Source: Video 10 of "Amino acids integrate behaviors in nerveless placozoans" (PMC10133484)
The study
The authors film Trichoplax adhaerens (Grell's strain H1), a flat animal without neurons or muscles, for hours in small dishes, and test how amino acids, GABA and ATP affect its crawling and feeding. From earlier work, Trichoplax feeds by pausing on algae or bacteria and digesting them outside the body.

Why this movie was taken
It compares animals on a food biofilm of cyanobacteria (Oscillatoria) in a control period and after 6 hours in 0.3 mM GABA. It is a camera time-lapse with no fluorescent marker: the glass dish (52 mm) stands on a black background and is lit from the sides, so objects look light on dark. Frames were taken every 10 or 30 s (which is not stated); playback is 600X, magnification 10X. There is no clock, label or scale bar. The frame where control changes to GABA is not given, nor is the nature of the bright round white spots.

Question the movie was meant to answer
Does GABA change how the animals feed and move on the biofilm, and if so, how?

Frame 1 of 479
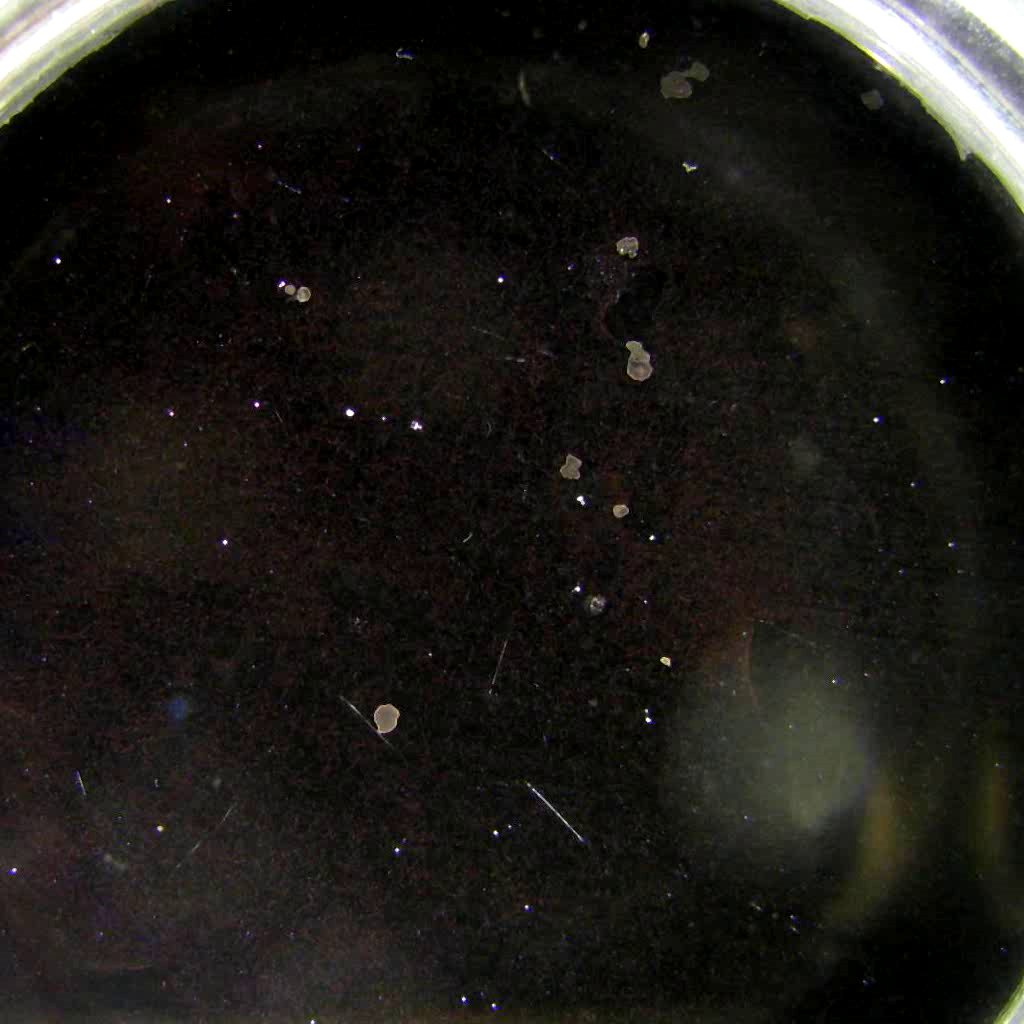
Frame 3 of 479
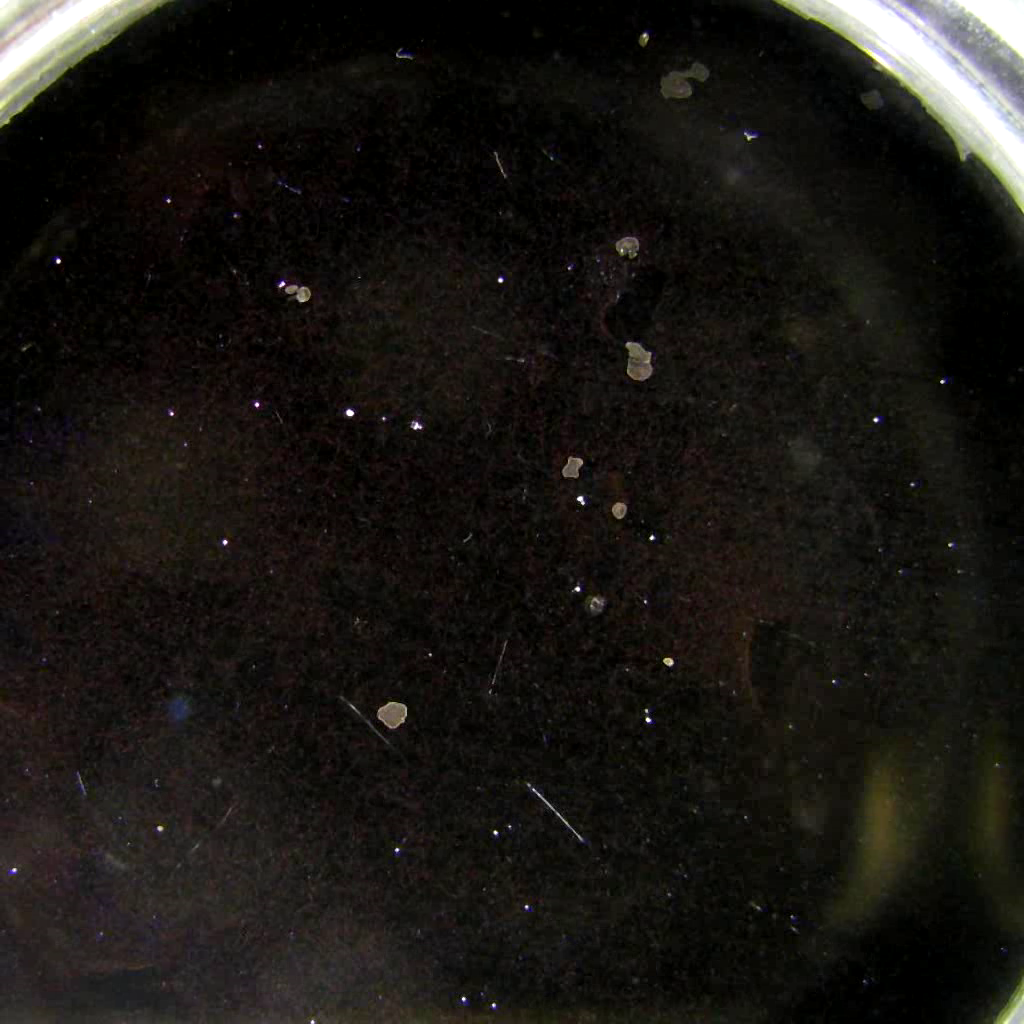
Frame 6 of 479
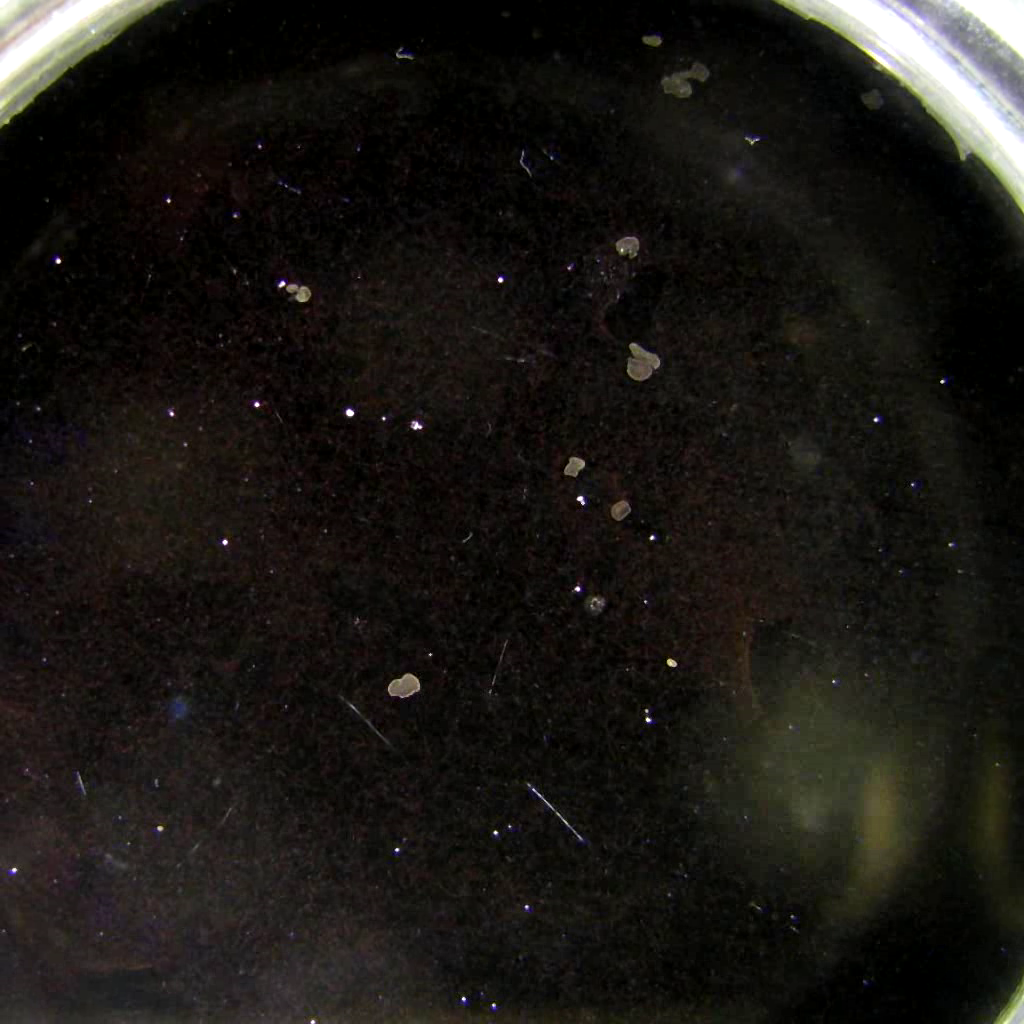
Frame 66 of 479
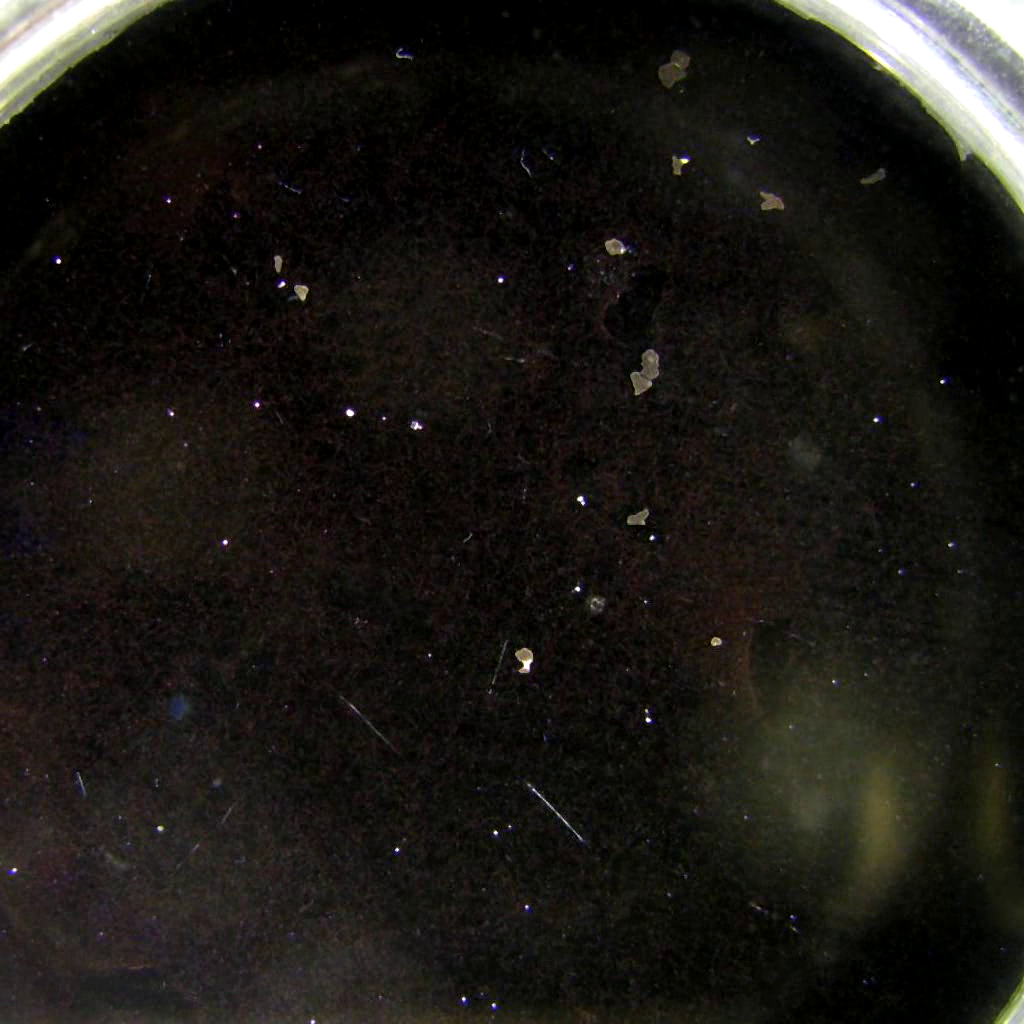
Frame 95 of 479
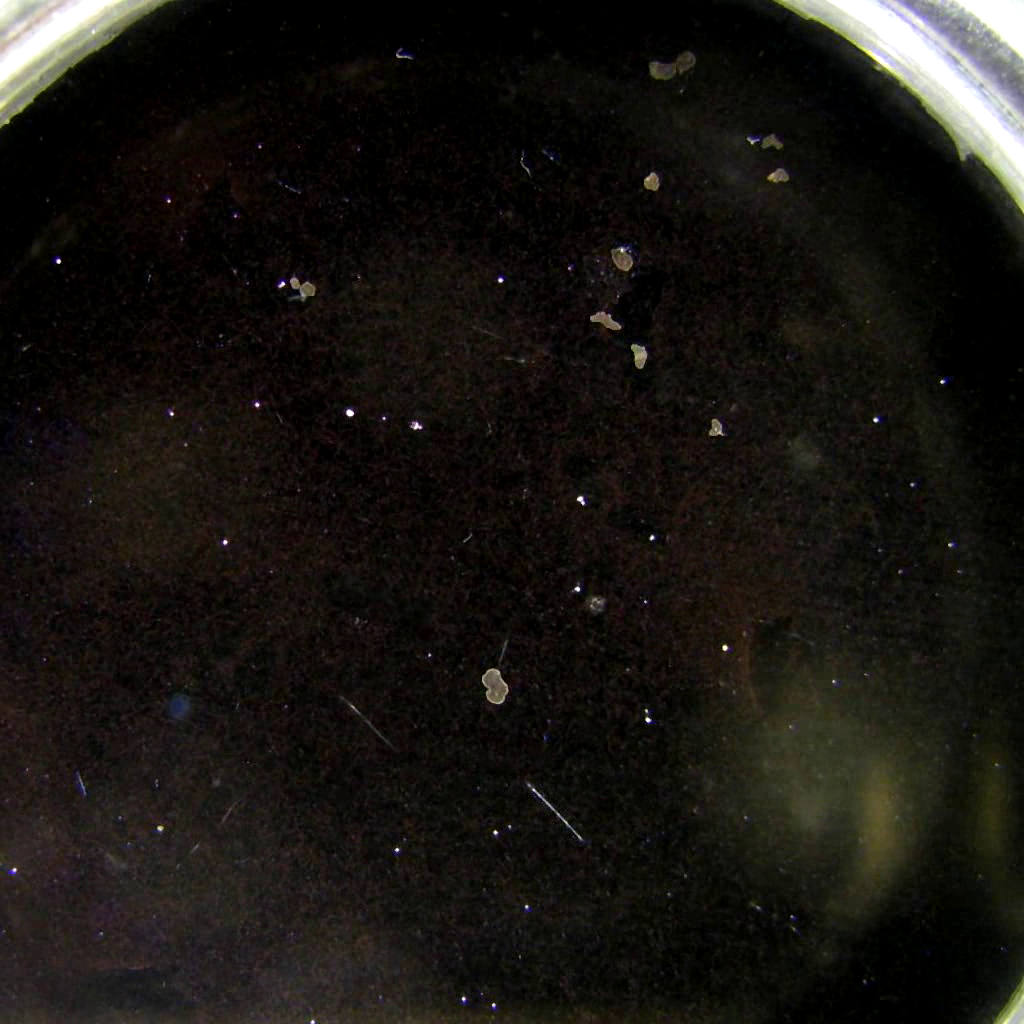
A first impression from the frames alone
Spread, hold and contract cycle has a similar period in animals of different size, before and after GABA. The notes place repeated contractions about 18-25 frames apart in small and large animals, in control and after six hours very likely in GABA. If a spreading signal or depletion of food beneath the body set the period, it might scale with body size or local film. A nearly size-independent period suggests a cellular or secretory timer, such as emptying and refilling of a digestive or peptide pool. This timer reading is inference, and few animals were scored.

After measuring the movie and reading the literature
Feeding rhythm shows no clear size dependence
In one dish, 16 records of brainless Trichoplax feeding in place showed spread-and-contract cycles whose length (typically 20-25 movie frames, probably 10-12 minutes) did not detectably change with body area over about a sixfold range, while what times the cycle remains untested.

Tests the claim needs but does not have come first: period against film density, phase coupling between neighbours, and a second GABA dish. Without them the cause of the rhythm is open.

Trichoplax feeds by stopping, spreading over its food, digesting it outside the body, then contracting. The first reader thought this cycle takes the same time in small and large animals, before and after GABA, and proposed a cellular timer.

The cycle is plain in the pixels: area falls and brightness rises together while the body stays put, and autocorrelation confirms a rhythm in the two records tested. The four named animals contract about every 18-25 frames, probably 10-12 min, since gliding speed favours 30 s per frame.

It is less uniform than claimed. Over all records, 27 of 38 intervals fall in 18-25 frames; the range is 15-48. The smallest control animal was slow (31, 26, 48) and the large control animal gave 41.

Period did not detectably change with area. In 16 records of 139-928 pixels the exponent is 0.10 (-0.13 to 0.33); with eight single S9 animals it is -0.01 (-0.20 to 0.19). These pooled fits exclude crossing or diffusion time across the whole body as the clock. Control animals alone do not exclude an exponent of 0.5, GABA animals alone lean upward (rho 0.54, p = 0.13), and six of 16 records have a single interval. Control and GABA records may include the same individuals. S9's largest objects were touching pairs and were dropped.

In GABA the cycles were shorter (20 against 25 frames, p = 0.011), but not against S9 (p = 0.13), so "unchanged" and "faster" both stay open.

The timer reading goes further than the data. Local food depletion also predicts size independence, because enzyme and food both scale with area. One large animal kept 19-22 frames for six intervals on nearly one spot, which weighs weakly against depletion. Repeated pauses in constant peptide or spontaneous groups, reported by Senatore et al., fit an intrinsic rhythm but do not test it here.

The paper shows the cycle and its usual interval (Figs 1 and 6); its supplementary S2 plot was read as a legend only. No size analysis was found there, in four searches, or in passages of three further papers. What is left as new is a modest negative scaling result.

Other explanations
1. Local digestion or depletion time, about 30%. For: enzyme and food both scale with area, so it also predicts no size dependence, which the first reader's reasoning missed. Against: steady period of one animal on a re-used spot. Film density not measured.
2. Period set by spread of a signal across the body, about 10%. Against: pooled slopes. For: control-only CI includes 0.5. A short size-dependent part could hide inside the hold.
3. Neighbours entraining each other, about 10-15%. For: coordinated groups in the literature; touching pairs in S9. Phase was not tested.
4. Selection artefact, about 15-20%. The stationarity filter and prominence threshold favour clear bouts; longer intervals appear at stricter thresholds.
5. GABA shortens the cycle: p = 0.011 in one dish, p = 0.13 against S9; no replicate dish.

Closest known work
Nearest: PMC5612019 (opened, passages): repeated pauses in constant peptide 5-17 min apart (9.11 +/- 4.22), more uniform within an animal; spontaneous groups 12.9 +/- 2.0; groups feeding on algae 9.09 +/- 4.6 min. Same: a pause rhythm of similar length. Differs: no size relation in the passages read.
PMC10133484 (opened; source): same cycle and period, GABA lowers the number of cycles; no size analysis found.
PMC4558020 (opened, passages): feeding pauses, some at fairly regular intervals; no size relation found.
PMC10089153 (opened, passages): larger animals glide with less order; locomotion, not feeding period.
PMC6737977: abstract only.
Left as new: only the lack of detectable size scaling.

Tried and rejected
S9 tracks of about 2,500 px as evidence of an eightfold size range: they are touching pairs. S2 segmentation failed. Strict thresholds left too few intervals and the script stopped on an empty group. The first background model let resting animals partly vanish and was replaced. A stationary share of tracked time (0.70 control, 0.56 GABA) includes debris and is not used as evidence. Not run: phase coupling between neighbours, film density against period, S9 glycine half, animal identity across the splice.

